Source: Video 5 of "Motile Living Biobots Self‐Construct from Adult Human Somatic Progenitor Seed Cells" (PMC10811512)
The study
The authors grow multicellular spheroids from single adult human bronchial epithelial cells (NHBE, genetically unmodified). The cells spend 14 days in a Matrigel-based matrix. The matrix is then dissolved and the spheroids are kept in liquid medium with retinoic acid in low-adhesive dishes. The authors call the spheroids Anthrobots, and study their shape, their behaviour and how the two relate.

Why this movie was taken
It is a sample from the survey of spheroid behaviour in a bare dish, in which positions are tracked over time and the paths are described. Single panel, transmitted light in greyscale, with no fluorescent marker. No special treatment is stated, and the spheroid's age and the exact contrast method are not given. One frame was taken every 1 s for about 4 min (254 frames); the authors' version plays at 15 frames per second. No clock or scale bar is visible in the first and last frames. The paper does not identify the smaller round objects in the field.

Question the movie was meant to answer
What does the spheroid do over these minutes, and if its position changes, what path does it take?

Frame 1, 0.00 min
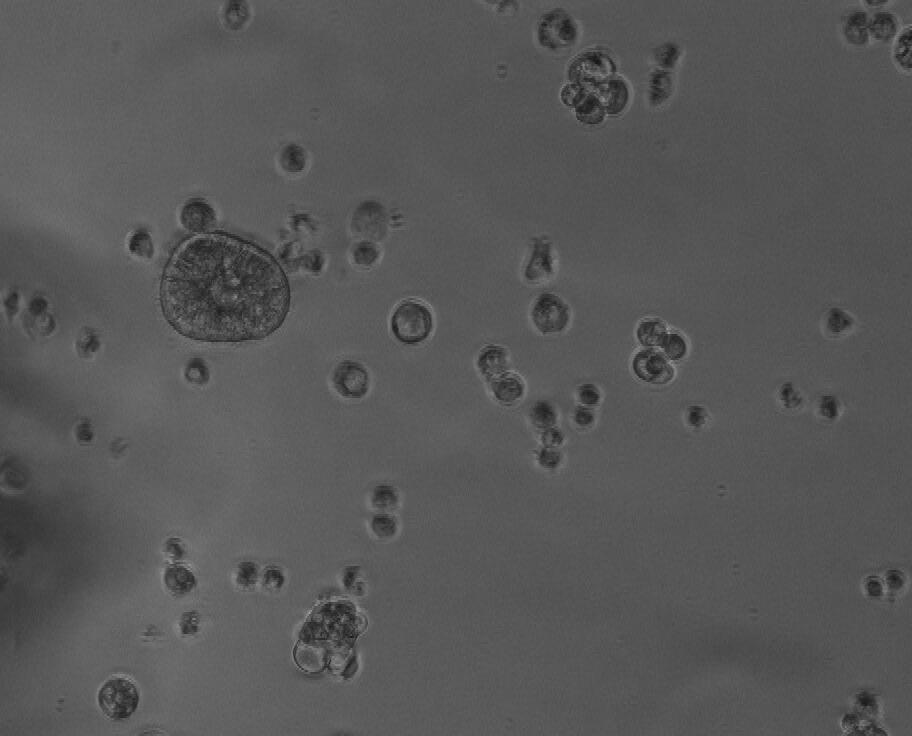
The large rounded body is an Anthrobot, a spheroid that grew by division from one bronchial epithelial cell. In the airway, multiciliated cells beat their apical cilia in coordinated strokes to move mucus. In Matrigel, airway spheroids usually enclose a lumen with the apical side inward. Other work shows that moving them into low-adhesion culture with retinoic acid can bring ciliated apical surfaces to the outside, where beating pushes against the medium and can propel the whole spheroid. Where the cilia sit and how they are aligned should decide whether it travels straight, circles, spins or stays put, and this recording tests that by following its position.

At this moment the spheroid is a compact, intact epithelium: its border is smooth and continuous, and fine radial striations near the rim fit tall cells packed side by side. The paler centre may be a remnant lumen or just a thickness effect. One side is flatter than the rest, so the body is not perfectly symmetrical. Cilia cannot be resolved, and one frame says nothing about motion. The smaller round bodies, some touching the spheroid, are unidentified, perhaps loose cells or small clusters. They can serve as tracers: shared movement would mean drift, while independent movement of the spheroid would favour self-propulsion.

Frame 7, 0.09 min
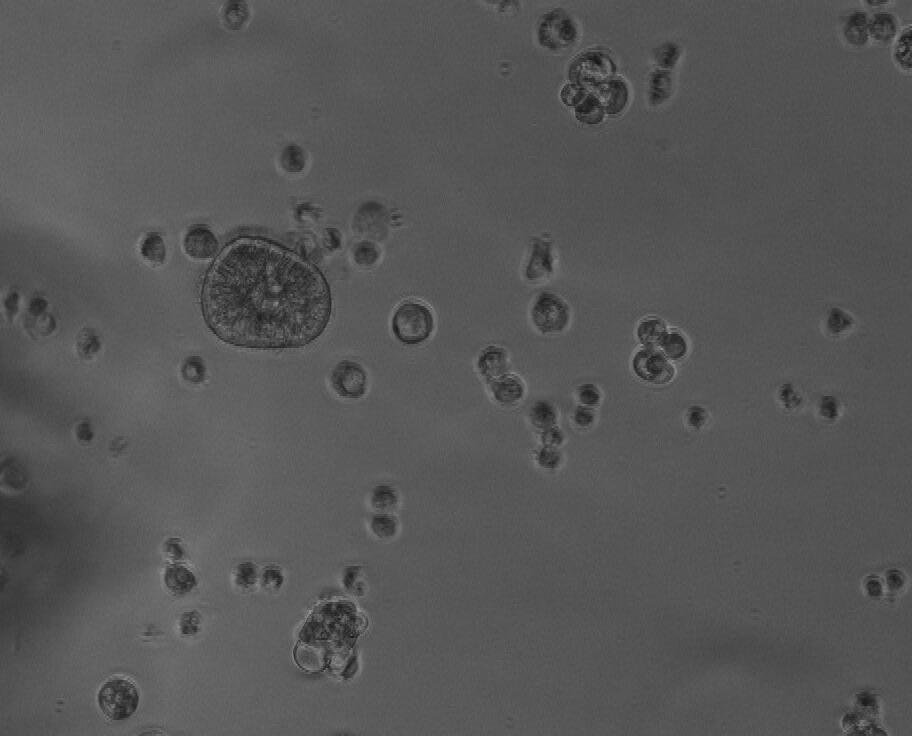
The Anthrobot is swimming: in about 6 s it advances roughly a third of its own diameter, while distant cells and clusters stay put, which rules out bulk drift and favours self-propulsion. Its progress is nearly even from second to second. At this scale inertia is negligible, so sustained travel needs continuous thrust, probably from many cilia beating on the outer surface. A faint fringe on the trailing margin might be cilia, but one frame per second cannot show their strokes.

The flattened side and the pale centre keep their orientation, so the epithelium translates as a rigid body with little or no spin in this plane. Its thrust is therefore roughly balanced across the direction of travel.

Nearby bodies report local flow. The one touching the spheroid slips around its flank toward the rear, another is drawn after it, and small bodies at the front are pushed forward and aside. Contact, displaced fluid and ciliary currents could all contribute.

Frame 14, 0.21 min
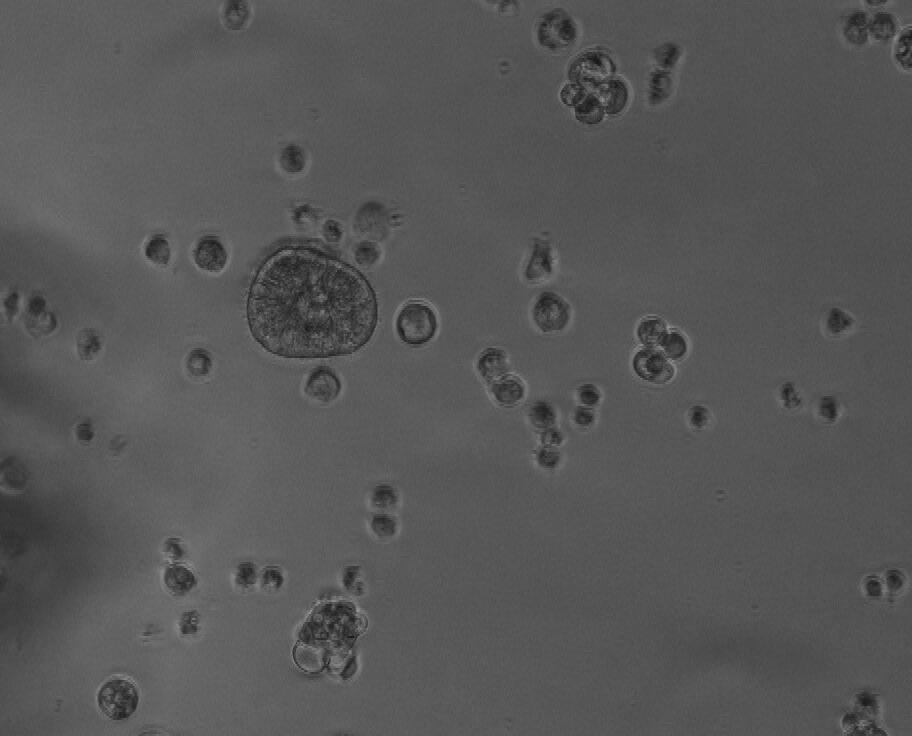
The Anthrobot keeps swimming at nearly the same pace, gaining a little over a third of a diameter in about 7 s, slightly toward its flattened side, while distant clusters stay still. Its outline and internal pattern keep their orientation, so the thrust remains balanced enough to prevent visible spin.

The clearest new evidence is a round body beside the flattened flank. It barely moves at first, then slides rearward faster as the spheroid draws alongside. A rigid ball dragged through viscous medium would carry adjacent fluid forward, so this backward movement fits outer cilia driving fluid along the flank, the reaction to which pushes the epithelium ahead. Direct ciliary contact is also possible, because the two come very close.

Behind the spheroid, loose bodies drift forward and converge on its wake, probably as fluid fills in. The round body in its path shifts ahead only slightly, and the gap is closing.

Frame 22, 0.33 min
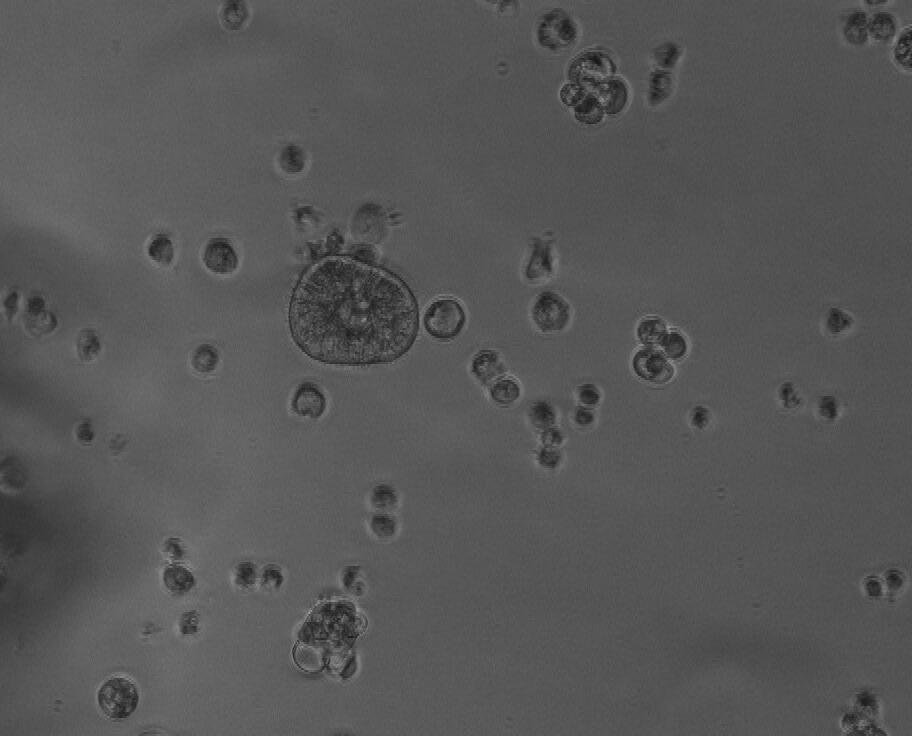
The Anthrobot has swum up to the loose body in its path and is now pushing it ahead, at some cost in speed. Over about 7 s the spheroid covers another third of a diameter, still veering slightly toward its flattened side. The body barely moves until the gap narrows, then travels at nearly the spheroid's speed, and over the same seconds the swimmer's pace falls by about a quarter. Without inertia, thrust and drag balance, so added drag should show as just such a drop, although weaker beating could do the same. The front is not simply pressing on its load, because a thin gap persists between them. Beating cilia or a film of trapped fluid could fill that space, and either would transmit the push.

The body beside the flattened flank keeps moving rearward and now also outward, while a pair farther ahead on that side edges slightly back. Both fit fluid driven back along this flank, as a ciliated surface would do.

There is still almost no in-plane turning, and the internal pattern stays the same, so the epithelium is not rolling either.

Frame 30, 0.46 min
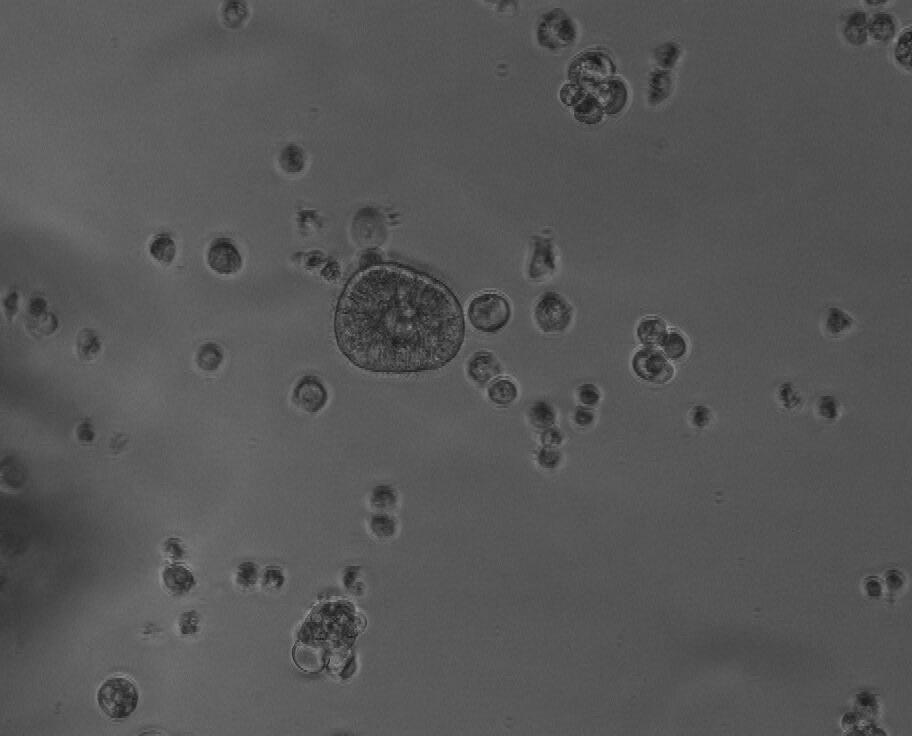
The Anthrobot keeps swimming with the loose body still ahead of it and regains part of its lost speed, though its pace stays some 15% below what it was before it took on the load. It covers a little over a third of a diameter in about 8 s. The load advances almost exactly with it, so the extra drag is modest compared with the spheroid's own. The thin gap between them also persists, which fits cilia or a fluid film transmitting the push.

The load is not being pushed straight ahead: as the spheroid veers toward its flattened side, the body slides slightly the other way around the front. Its internal pattern changes too, so near-surface flow or ciliary contact is probably turning it.

Along the opposite flank, small bodies slip behind the spheroid and fold into its wake. The body that moved outward past the flattened flank now drifts back inward, as expected once fluid refills the space behind the swimmer. The flattened side and pale centre hold their orientation.

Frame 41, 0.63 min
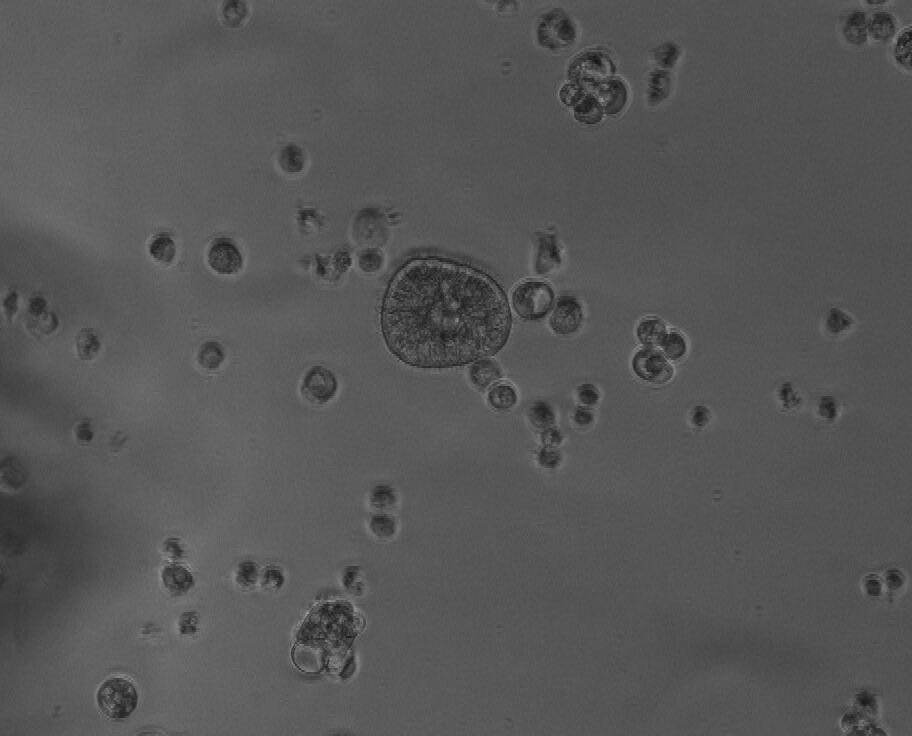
The Anthrobot has run into more obstacles and slows, but it does not stop. It covers a little over a third of a diameter in about 10 s, and after the first couple of seconds its pace falls by roughly a third. The drop coincides with its leading shoulder, on the flattened side, reaching a pair of loose bodies that yields only slightly outward. The spheroid then veers gently away from that side, reversing its earlier drift, and its body turns about 6° the same way. Contact or drag at that shoulder would supply both the sideways push and the turning force. A change in ciliary beating is also possible.

The original load slides farther around the front and meets a second body, which starts moving late in the interval, so the push now passes through a chain. Each added load appears as lower speed, as expected without inertia.

A body at the rear flank is left behind almost unmoved, suggesting no lasting adhesion.

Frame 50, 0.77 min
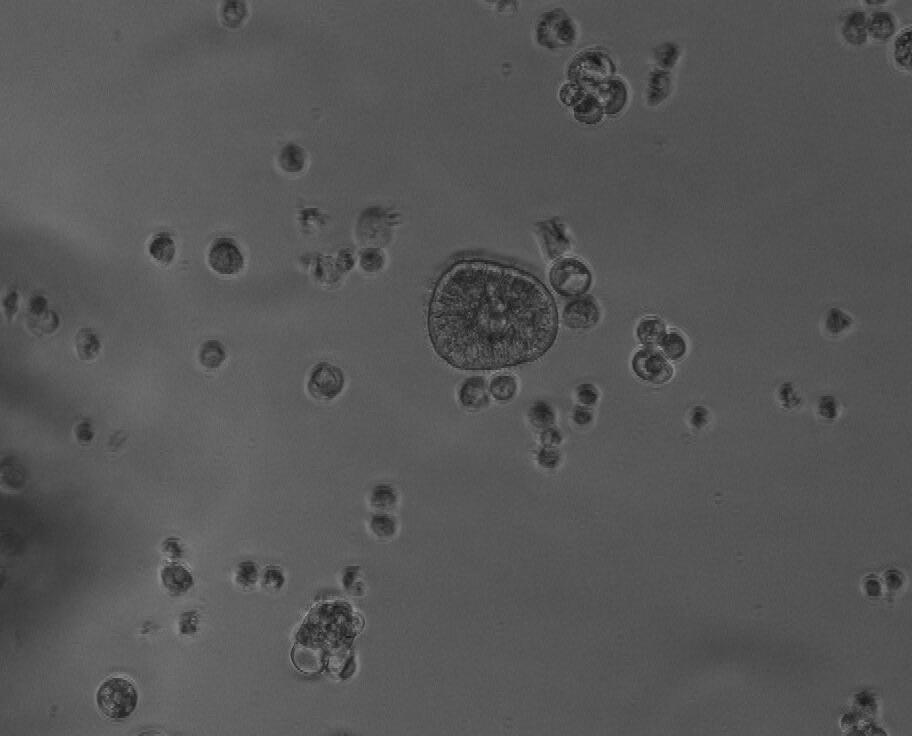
The Anthrobot gets past the pair at its flattened flank and speeds up again, which supports obstruction as the main cause of the earlier slowdown. It covers a little over a third of a diameter in about 8 s, slowly for the first half and roughly half again as fast afterward.

In the first couple of seconds the pair pivots: the inner body swings rearward and outward, while its partner swings inward, until both lie along the flank. Rearward flow or contact from beating cilia would turn them this way, whereas a passively dragged surface would tend to carry the inner body forward. The pair then stays almost fixed as the epithelium slides by.

At the front, the original load rolls off toward the opposite shoulder and tilts an elongated body there. The second body, pushed forward later, now sits nearer the leading edge. The spheroid's veer has faded into a nearly straight path without visible spin. A fine fringe on the trailing margin is clearer, probably cilia, though their beat remains unresolved.

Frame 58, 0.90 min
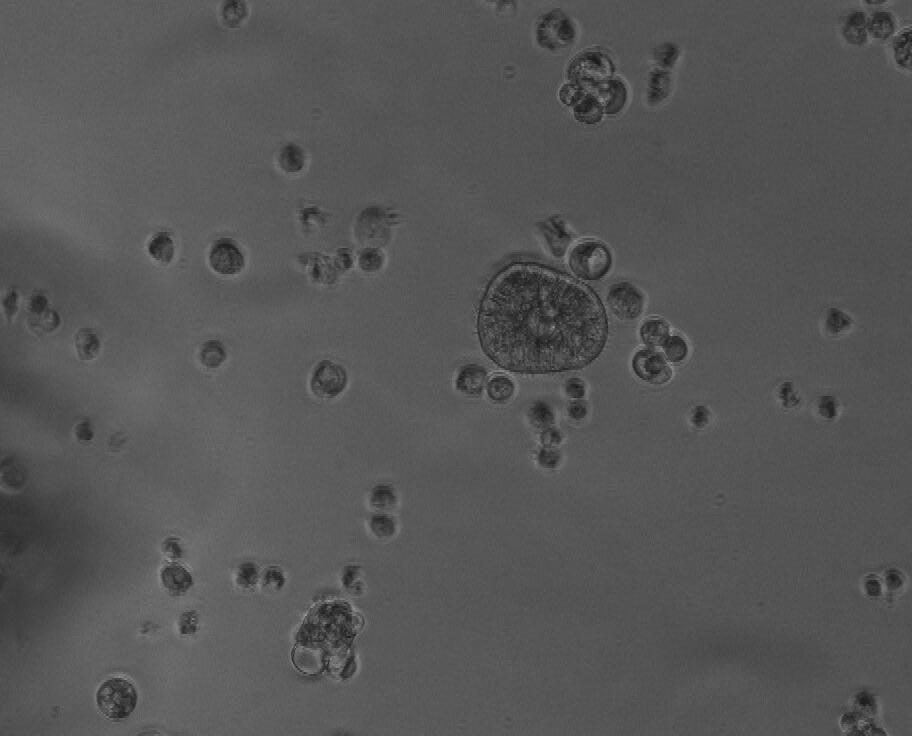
The Anthrobot holds an almost straight course at an even pace, covering about 40% of its diameter in about 8 s, so its ciliary thrust remains steady. Its body swings about 6° toward its flattened side, undoing most of the turn it took when the pair obstructed that shoulder. With the obstruction behind it, drag is probably more symmetrical again.

It is now shedding its original load: that body advances less than half as far as the epithelium and slips outward around the shoulder. Its changing internal pattern suggests it is also turning. The second body still moves at nearly the spheroid's speed, separating from the first and closing on a compact cluster, whose nearest cells just begin to shift.

On the flattened side, a small pair ahead stays still at first, then slides rearward and slightly inward as the spheroid draws alongside. Rearward ciliary flow explains this better than passive dragging would, though the beat itself remains unseen. The pair passed earlier is left at the rear corner, where its trailing body swings inward, probably with fluid refilling the wake.

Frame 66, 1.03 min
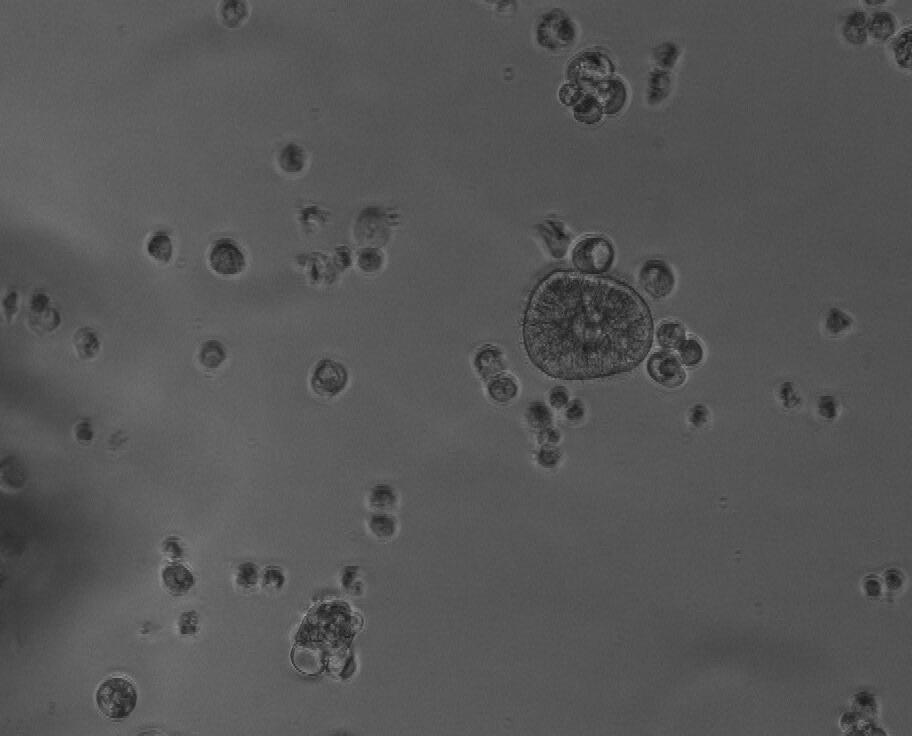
The Anthrobot swims on without stalling, covering a little over a third of its diameter in about 8 s, and begins pushing the compact cluster ahead. The cluster is almost still until the gap narrows, then in the last 2 to 3 s it moves at nearly the spheroid's pace. Any slowing is too small to judge yet. Fluid squeezed between them, beating cilia or direct contact could transmit this push.

The front is also clearing its other loads. The original one is now almost stationary as the epithelium slides past it. The second body slips forward and outward around the same shoulder, away from the cluster.

At the flattened flank, the inner body of a pair swings rearward and outward during the first half while its partner barely moves, again fitting ciliary flow directed backward. The spheroid veers slightly toward that side over the same seconds, then runs straight, while its body rocks back about 5° away from that side. Such small, reversing swings suggest shifting contacts rather than a built-in spin. Behind it, the trailing pair pivots inward and forward, probably with fluid entering the wake.

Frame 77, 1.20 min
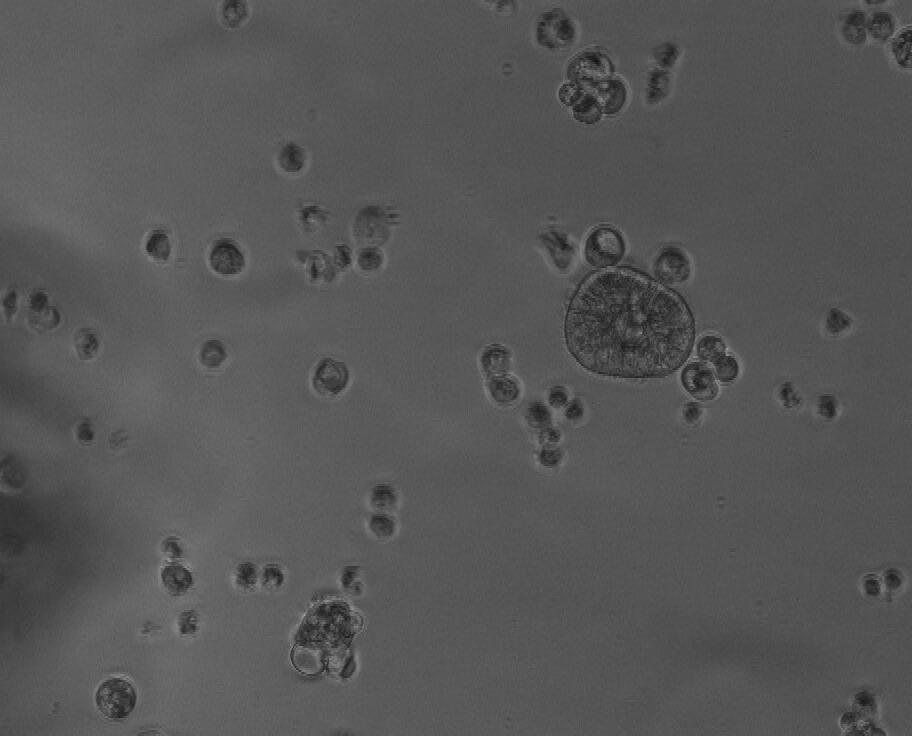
The Anthrobot's advance falters and then partly recovers, the nearest thing to a stall so far, and its body begins a clear turn. It gains about a third of its diameter in 10 s, but more than half of that comes in the first 3 to 4 s. It then barely advances for a similar time before picking up again.

The body rotates about 11° toward its flattened side, mostly during the first 4 s, while its path stays nearly straight. The cluster lies on the flattened-side shoulder of the front, so its off-centre drag probably pulls that side back and turns the epithelium. Uneven ciliary beating could also do it. The internal pattern turns as one piece, so this is rotation in the plane of the dish, not a roll.

The cluster and the two bodies at the opposite shoulder slow with it while distant cells stay still, so the swimmer itself faltered. Drag or contact from several loads at once is a likely cause. However, the cluster was already moving at full pace beforehand, so a brief loss of thrust or friction with the dish remains possible.

The cluster travels as one unit, turning slightly, so its cells probably adhere. A small body beside it edges rearward despite the approaching load, again fitting backward ciliary flow.

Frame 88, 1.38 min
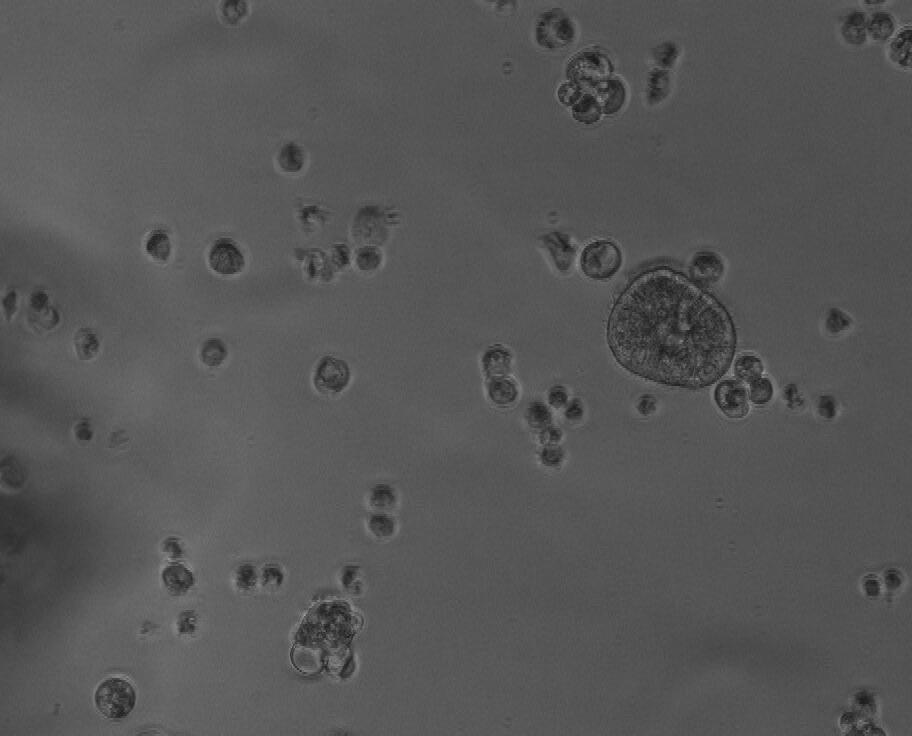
The Anthrobot keeps turning, and its path now begins to follow. Over about 11 s it advances a third of its diameter, while its flattened margin and pale interior rotate together by roughly another 12°, steering its front toward the flattened side. The course, nearly straight at first, bends the same way only in the second half, so the body turned before the path did. The cluster at that shoulder slips outward as it is pushed, so its off-centre drag probably supplies the torque. Uneven ciliary thrust could contribute.

The epithelium first picks up speed, then slows sharply in the last 4 s or so, as the cluster nears another loose body that just begins to shift. Around the start of that slowdown, the small body along the flattened flank shoots rearward at its fastest, having barely moved before. Flank cilia therefore probably keep driving fluid, which favours obstruction over a general loss of beating, though the strokes remain unseen.

At the opposite shoulder, the original load drifts inward and slightly back as the spheroid leaves it, while the second body is still carried along, a little slower than the swimmer.

